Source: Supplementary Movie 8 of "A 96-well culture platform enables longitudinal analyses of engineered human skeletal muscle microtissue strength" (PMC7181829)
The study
The authors cast a 96-well silicone plate (MyoTACTIC) in which primary human muscle progenitor cells, seeded in a hydrogel between two flexible posts, form a small 3D muscle tissue (hMMT). They test how calcium and contraction can be followed in the tissues without removing them from the plate.

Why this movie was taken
It is part of the description of calcium handling in the tissues. The cells carry the calcium sensor GCaMP6f under the muscle-specific MHCK7 promoter (green, brighter when calcium rises). Three representative epifluorescence videos are listed, for differentiation Days 7, 10 and 14; a title card reading "Differentiation Day 7" opens the file. Tissues are stimulated with acetylcholine (ACh, 2 mM), added directly to the well. The methods give 4X magnification, 11 frames per second and 37 °C for calcium imaging; playback is 3X fast forwarded. No clock or scale bar is visible in the frames supplied, and the exact moment of ACh addition is not stated.

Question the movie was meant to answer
What does the calcium signal do around ACh stimulation, where in the tissue, and how do the three culture ages compare?

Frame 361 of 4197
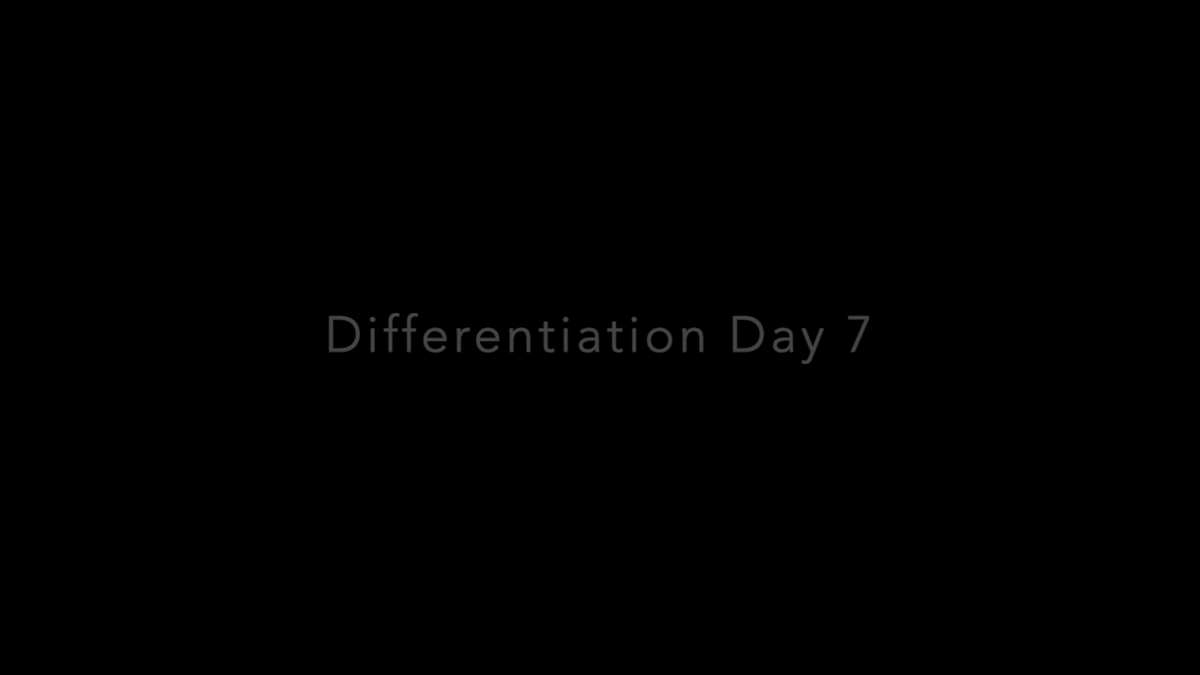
The system is a small human skeletal muscle built in culture: muscle progenitor cells in a hydrogel fuse into multinucleated myotubes, which lie along the axis between two flexible posts and pull on them when they contract. No motor neurons are part of the described culture, so bath-applied ACh stands in for the nerve. In skeletal muscle generally, ACh opens nicotinic receptors, sodium entry depolarizes the membrane, and the voltage sensor Cav1.1 triggers RyR1 to release calcium from the sarcoplasmic reticulum. Calcium binding to troponin permits contraction, and SERCA pumps then return calcium to the store. GCaMP6f reports the cytosolic calcium in this chain, and the MHCK7 promoter favours its expression in differentiated muscle cells. Receptor number, release machinery and calcium stores usually mature after fusion, so the size, spread and recovery of the response at Days 7, 10 and 14 can test that maturation. At 2 mM, a dose that probably saturates the receptors, sustained exposure may also desensitize them.

The tissue's present state cannot be read: the frame holds only the "Differentiation Day 7" title, so its darkness says nothing about resting calcium. Day 7, the youngest age, comes first, and its baseline remains to be seen.

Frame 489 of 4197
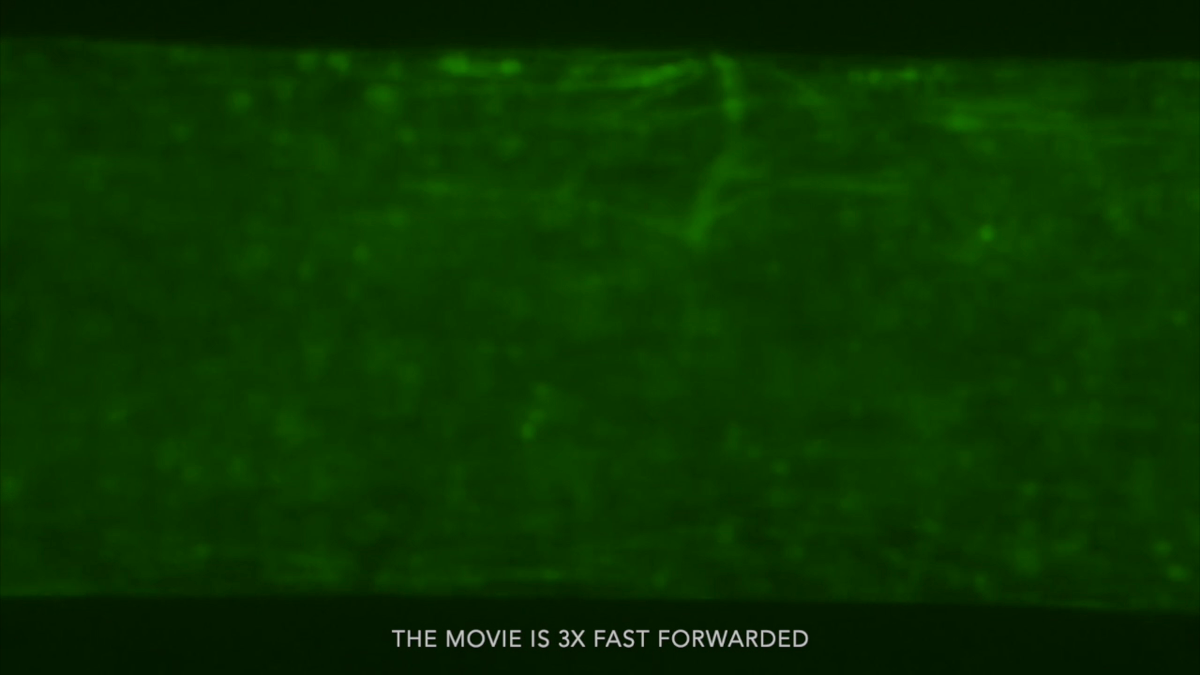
The Day 7 tissue goes from a quiet baseline to a broad calcium rise, strongest along one long edge. At rest, GCaMP6f is low across the tissue, and a few small spots and one short transverse element brighten briefly while their neighbours stay dim: isolated, asynchronous spontaneous release, not tissue-wide activity. Then the whole tissue brightens abruptly, and thin myotubes lying along the tissue axis, plus a branched element crossing them, stand out near that edge.

So many cells rising together fits ACh reaching the tissue and opening nicotinic receptors, although the addition itself is not seen. The edge may lead because ACh arrives there first, or because those myotubes carry more receptor, release machinery or sensor. The crossing element is probably a misaligned myotube. The diffuse rise elsewhere probably includes out-of-focus light from other depths, so it cannot be assigned to single cells. The tissue's outline barely moves, so clear shortening is not yet evident.

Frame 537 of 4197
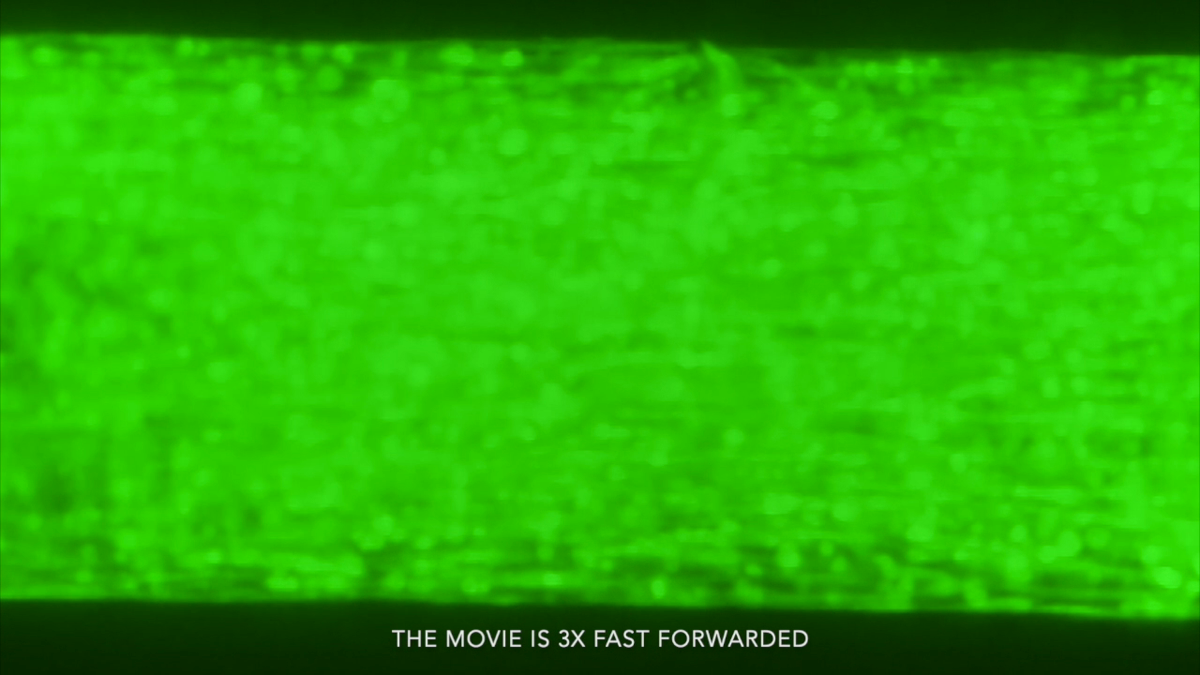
The Day 7 calcium rise fills the tissue from its surface inward and then holds. The first edge leads, the opposite edge follows as rounded cells and axial myotubes light up there, and the core catches up last until GCaMP6f is high almost everywhere. Both margins preceding the core favours ACh diffusing in from the bath over a special group of myotubes at one edge, though uneven receptor or sensor levels could add to it. An action potential crosses a myotube in milliseconds, so this gradual recruitment probably tracks agonist arrival.

No decline is visible yet. Persistent ACh probably keeps the cells depolarized, so calcium release and entry outpace SERCA, but near-saturated signal could mask the true peak or a small fall. The crossing element loses contrast as its neighbours brighten, which does not show that its calcium dropped.

The myotubes do shorten, though weakly: cells in the late-filling end are drawn toward the middle while those at the other end shift slightly the opposite way, so the visible length contracts by about 2%. Day 7 myotubes therefore already turn this calcium into some force.

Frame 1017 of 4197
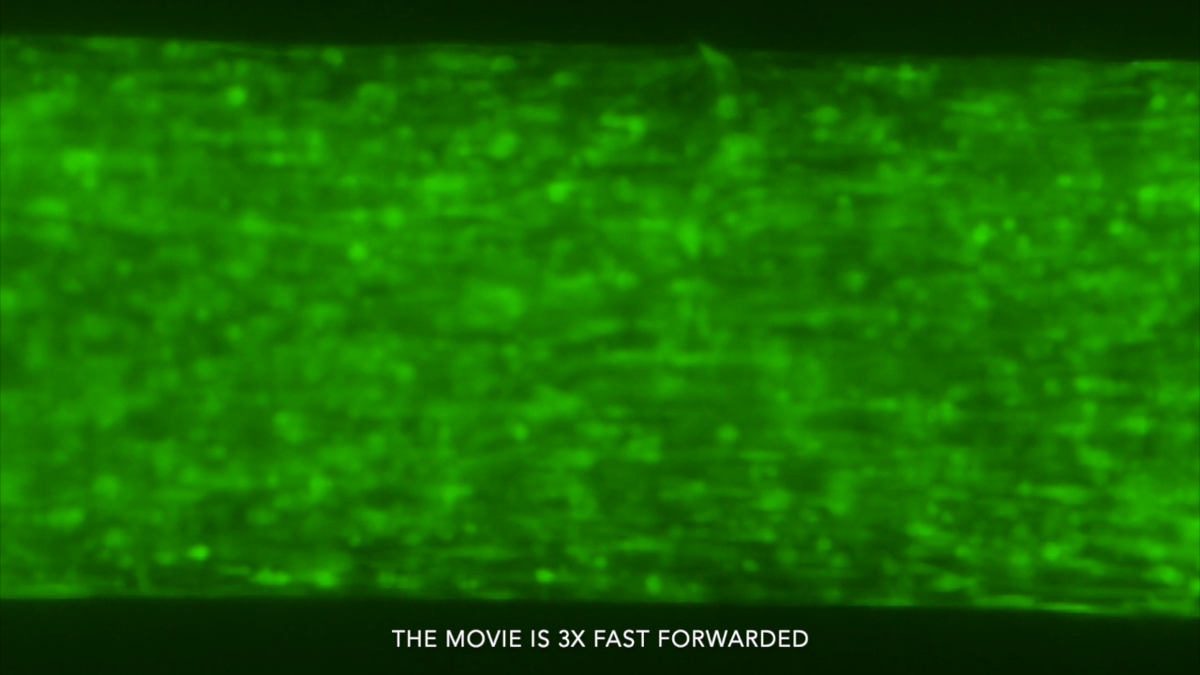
The Day 7 tissue is now clearing its calcium, slowly and unevenly. The last dim core patches first fill in and GCaMP6f holds high; then the signal falls across the whole tissue, faster at first and then tailing off. Margins that responded early begin to dim early, while the late-filling end stays bright longer, so recovery partly follows the order of recruitment.

Nothing indicates that ACh was washed out, so nicotinic receptors are probably desensitizing, letting SERCA and surface extrusion overtake release and entry. Depleted stores, inactivated release or ACh breakdown by cholinesterase could also contribute. A decline this much slower than a twitch transient fits a gradually fading drive, not sensor kinetics; bleaching may add a little.

The weak shortening peaks at about 2.4% of the visible length near frame 560, then fades as cells slide back; half is lost by about 660, while GCaMP6f keeps over 90% of its displayed rise, and almost all by about 870. Force probably needs more calcium than it takes to light a nearly saturated sensor, so relaxation can reveal a calcium fall that the signal hides. Rounded cells and short myotube segments stay bright beside dim neighbours, suggesting slower clearance or more sensor. GCaMP6f has not returned to its quiet baseline.

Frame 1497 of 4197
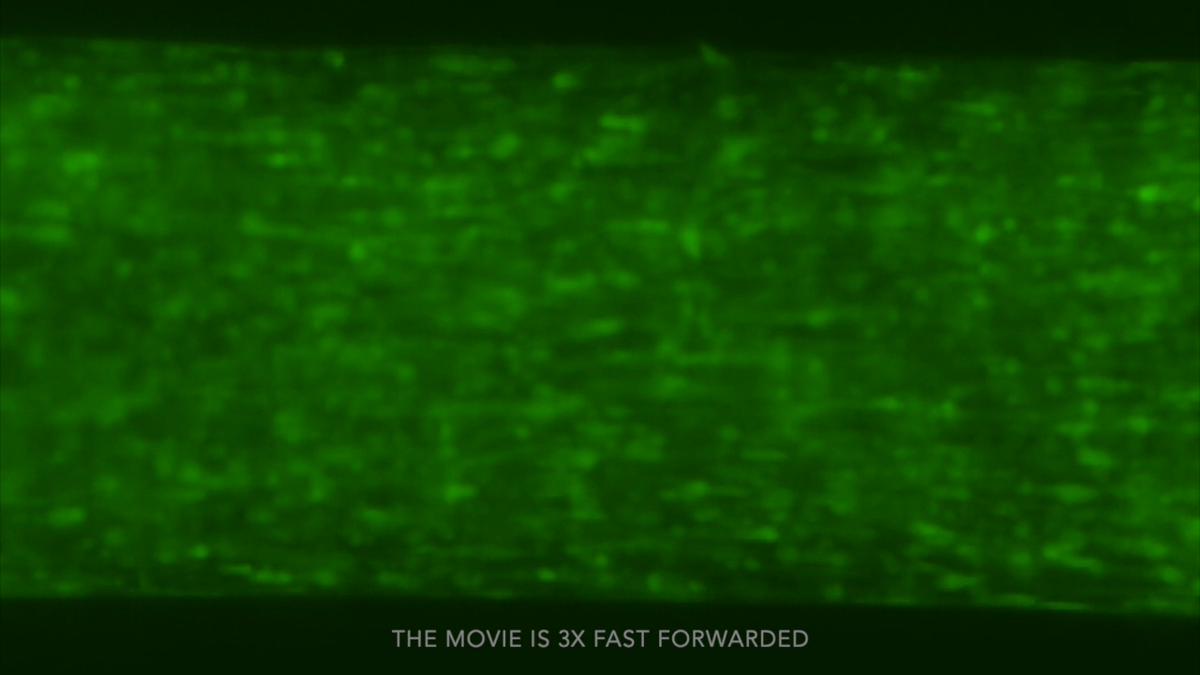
The Day 7 tissue keeps clearing calcium without a second rise. GCaMP6f falls smoothly, with the larger drop early in this interval and a slower tail. The late-filling end loses the most signal and now roughly matches the rest, so the recovery lag left by staggered recruitment is closing.

This shape fits a waning ACh drive, probably from receptor desensitization, with SERCA refilling the store as release and entry shrink; depleted stores remain an alternative. Weak SERCA is a less likely cause of the long tail, because electrically evoked twitches in a companion movie of a Day 7 tissue lose most of their calcium signal within about 40 frames at the same 3X playback. Residual calcium entry through receptors that still respond is more likely, with some bleaching.

Several rounded cells that stood out earlier now blend into their neighbours while some elongated segments stay bright, so slow clearance is not a property of all rounded cells. Signal remains above the quiet baseline, and the tissue's outline is essentially unchanged.

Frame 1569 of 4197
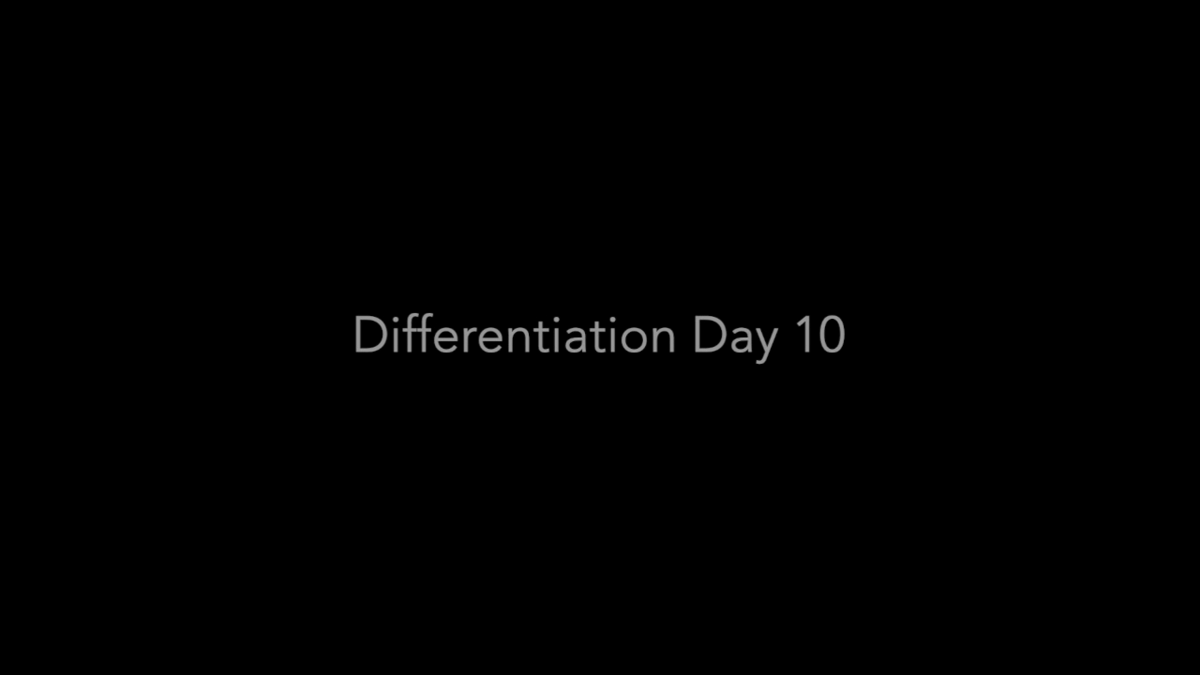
The Day 7 tissue ends its recording with calcium still above its quiet baseline and slipping only slowly. GCaMP6f loses a few percent over these last moments, and the same rounded cells and short axial myotube segments stay bright. Clearance by SERCA and surface pumps is probably only just ahead of residual entry or leak, as expected if a small fraction of receptors still responds to ACh. Bright cells may instead simply hold more sensor. The clip stops before full recovery, with roughly a quarter of the displayed rise remaining, so its duration cannot be measured.

The movie then moves to Day 10, with only its title showing, so nothing can yet be read from that tissue. Three more days of differentiation could bring more receptors, stores and SERCA; faster recruitment and clearance would fit that, though brightness between ages also depends on sensor expression.

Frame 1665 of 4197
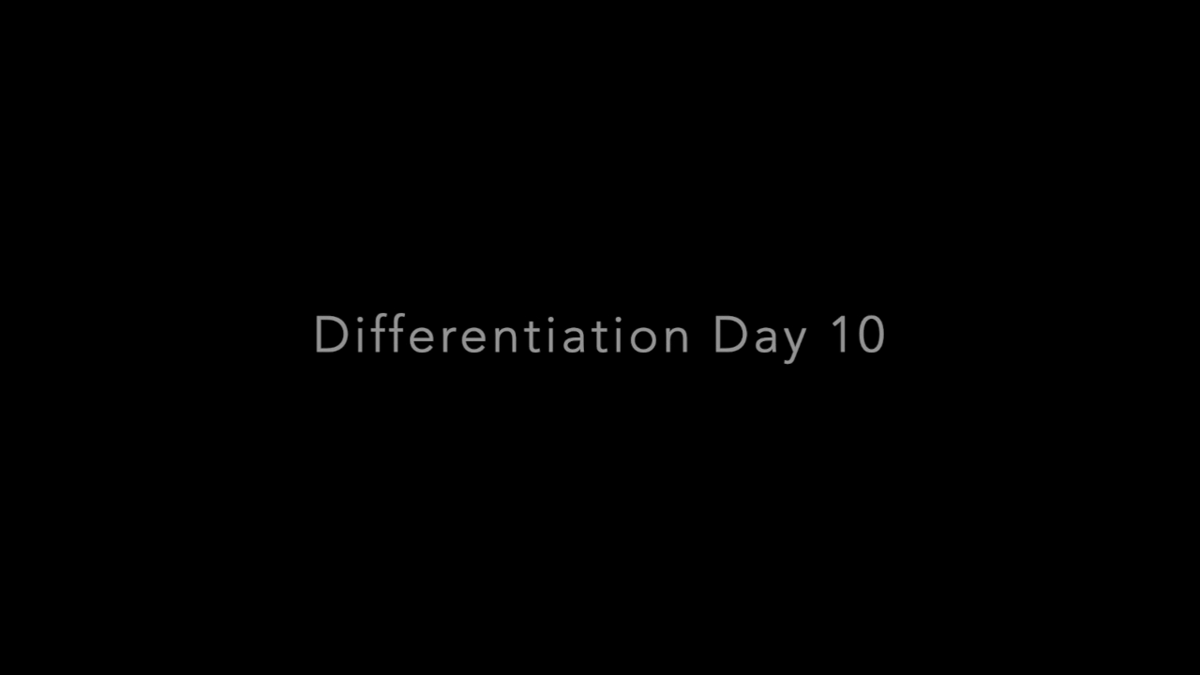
The Day 10 tissue has not yet appeared: this whole interval is its title card, so no calcium, structure or contraction can be read, and the darkness is not a resting baseline.

The Day 7 response sets what to look for next. If agonist arrival alone paced that surface-to-core filling, the Day 10 tissue should fill in a similar order, provided ACh enters the well in the same way. If receptor number, excitability or release machinery were limiting, more mature myotubes should respond more synchronously, with activity running along their length. Better-developed sarcomeres should show as stronger shortening than the 2% or so at Day 7. Greater SERCA capacity could steepen the decline, but only if the fading ACh drive is not what limits it. Spontaneous activity before ACh is also worth comparing. With one representative tissue per age, any difference will suggest maturation but not establish it.

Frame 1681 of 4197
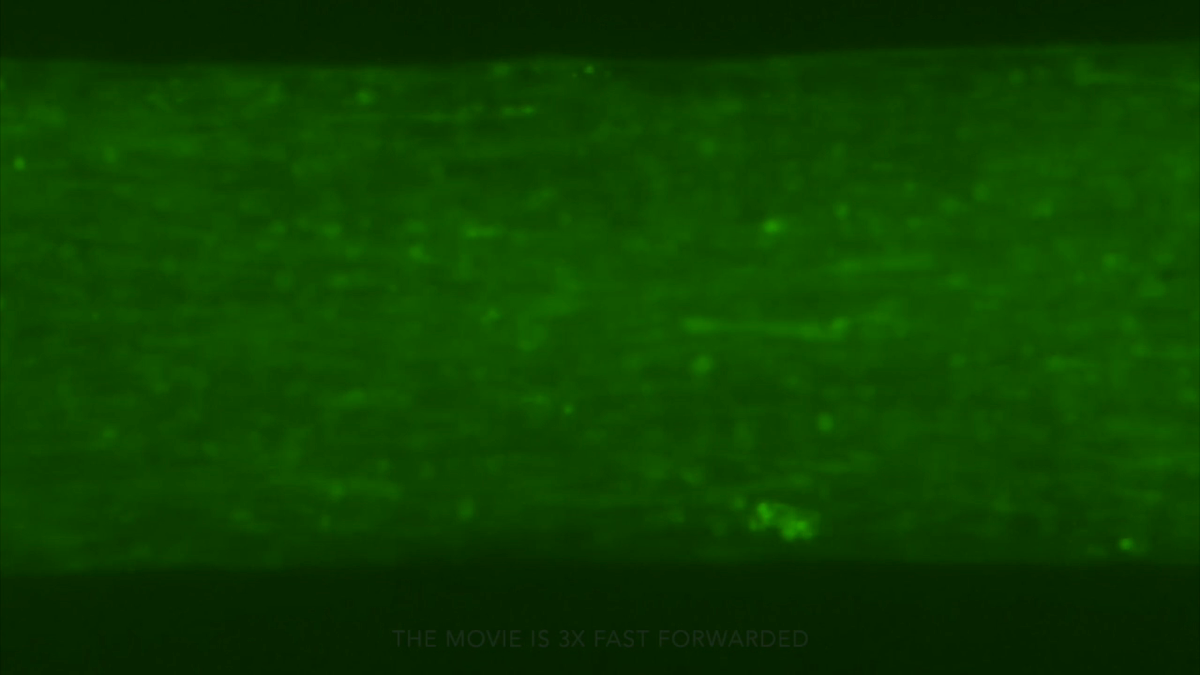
The Day 10 tissue comes into view in what is probably its resting state, before ACh acts. GCaMP6f is low to moderate and fairly even from margin to margin, with neither long edge leading as the first edge did at Day 7. Fine axial streaks fill the width of the tissue, as expected of densely packed myotubes aligned along the tension between the posts.

A few elongated segments, scattered rounded cells and an irregular clump near one margin are brighter. They could be cells caught during spontaneous calcium release, or cells with more sensor or raised resting calcium; the clump could also be damaged cells or autofluorescent material. The diffuse signal could reflect sensor accumulating with differentiation as well as resting calcium, so it cannot be compared directly with Day 7. This view is too short to judge spontaneous activity or contraction.

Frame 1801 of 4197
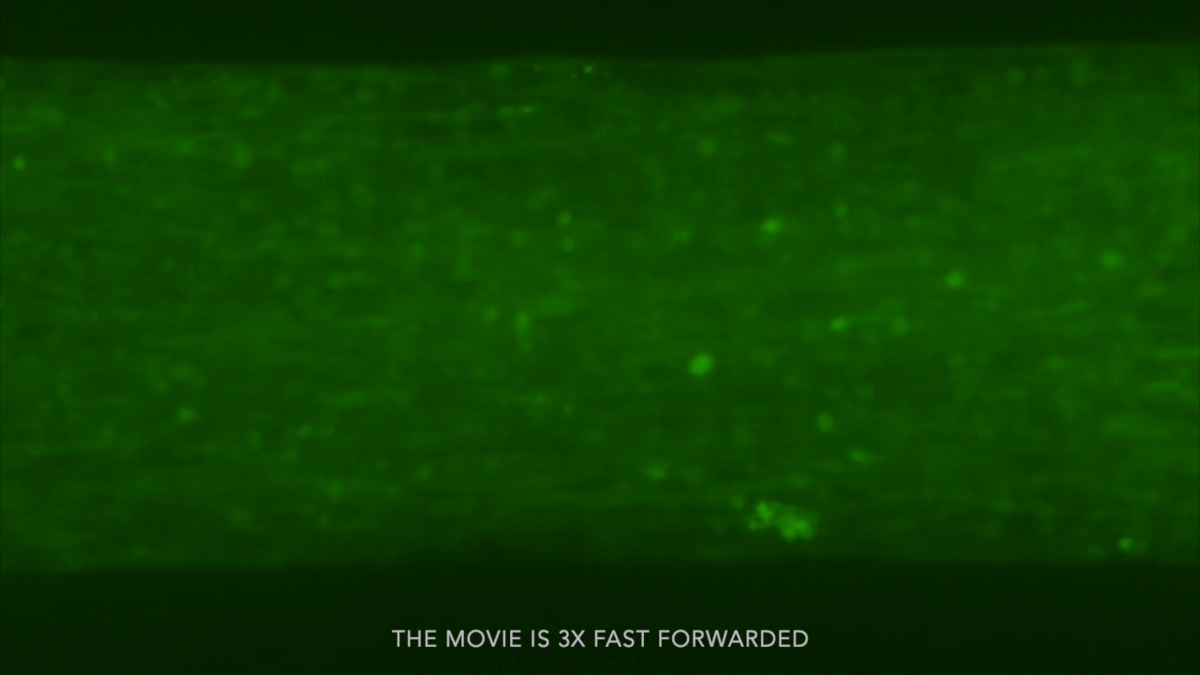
The Day 10 tissue is spontaneously active at rest: single cells and myotube segments raise and clear calcium on their own schedules, with no tissue-wide rise to suggest ACh is acting. The long axial segment that was bright near the core has dimmed, while a nearby rounded cell has flared. Another rounded cell brightens, fades and brightens again, and one axial streak dims and later returns. Such flares are clearly more frequent than in the sparse Day 7 rest period, although brighter sensor may make them easier to detect.

Most neighbours stay dim during these events, so the activity is not spreading detectably between cells. Local release through RyR1 or IP3 receptors, or spontaneous depolarization of individual cells, could produce it. The flaring rounded cells are probably unfused myocytes or short myotubes, since MHCK7 favours differentiated muscle.

The irregular clump and a few rounded cells stay constant, consistent with autofluorescence, damage or more sensor. The margins hardly move, so these isolated transients cause no visible tissue shortening.

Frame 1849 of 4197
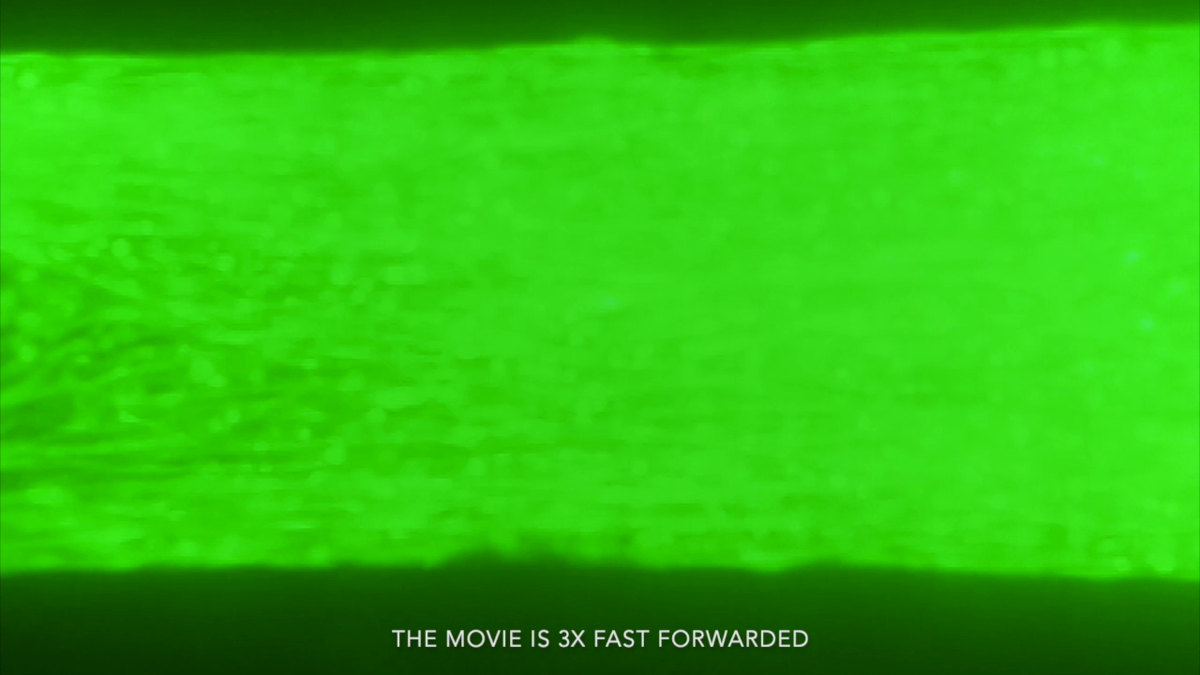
The Day 10 tissue now mounts a massive calcium response, most likely to ACh. GCaMP6f rises first at one end and along one margin, then a ragged front of myotubes moves down the tissue axis and across toward the other margin. That second margin starts later than the core, and at the far end the lower core, with its rounded cells and myotubes, fills last.

Only one margin leads clearly, unlike the two-sided filling at Day 7, and the end-to-end direction probably reflects where ACh reached the tissue. A front this gradual, with half-rise spread over about 30 frames across the field against about 12 at Day 7, fits agonist spreading onto successive myotubes, each then releasing stored calcium. A single action potential would cross within milliseconds, though cell-to-cell differences in excitability could roughen the front.

The tissue moves more than at Day 7: cells and the bump on its margin are drawn toward the early-responding end by up to nearly a tenth of the tissue's width, and that end thickens. Myotubes there are therefore probably shortening and pulling on later ones. Glow from the bright signal may exaggerate the thickening. Near-saturation hides the true peak, so amplitude cannot be compared between ages, and no decline has begun.

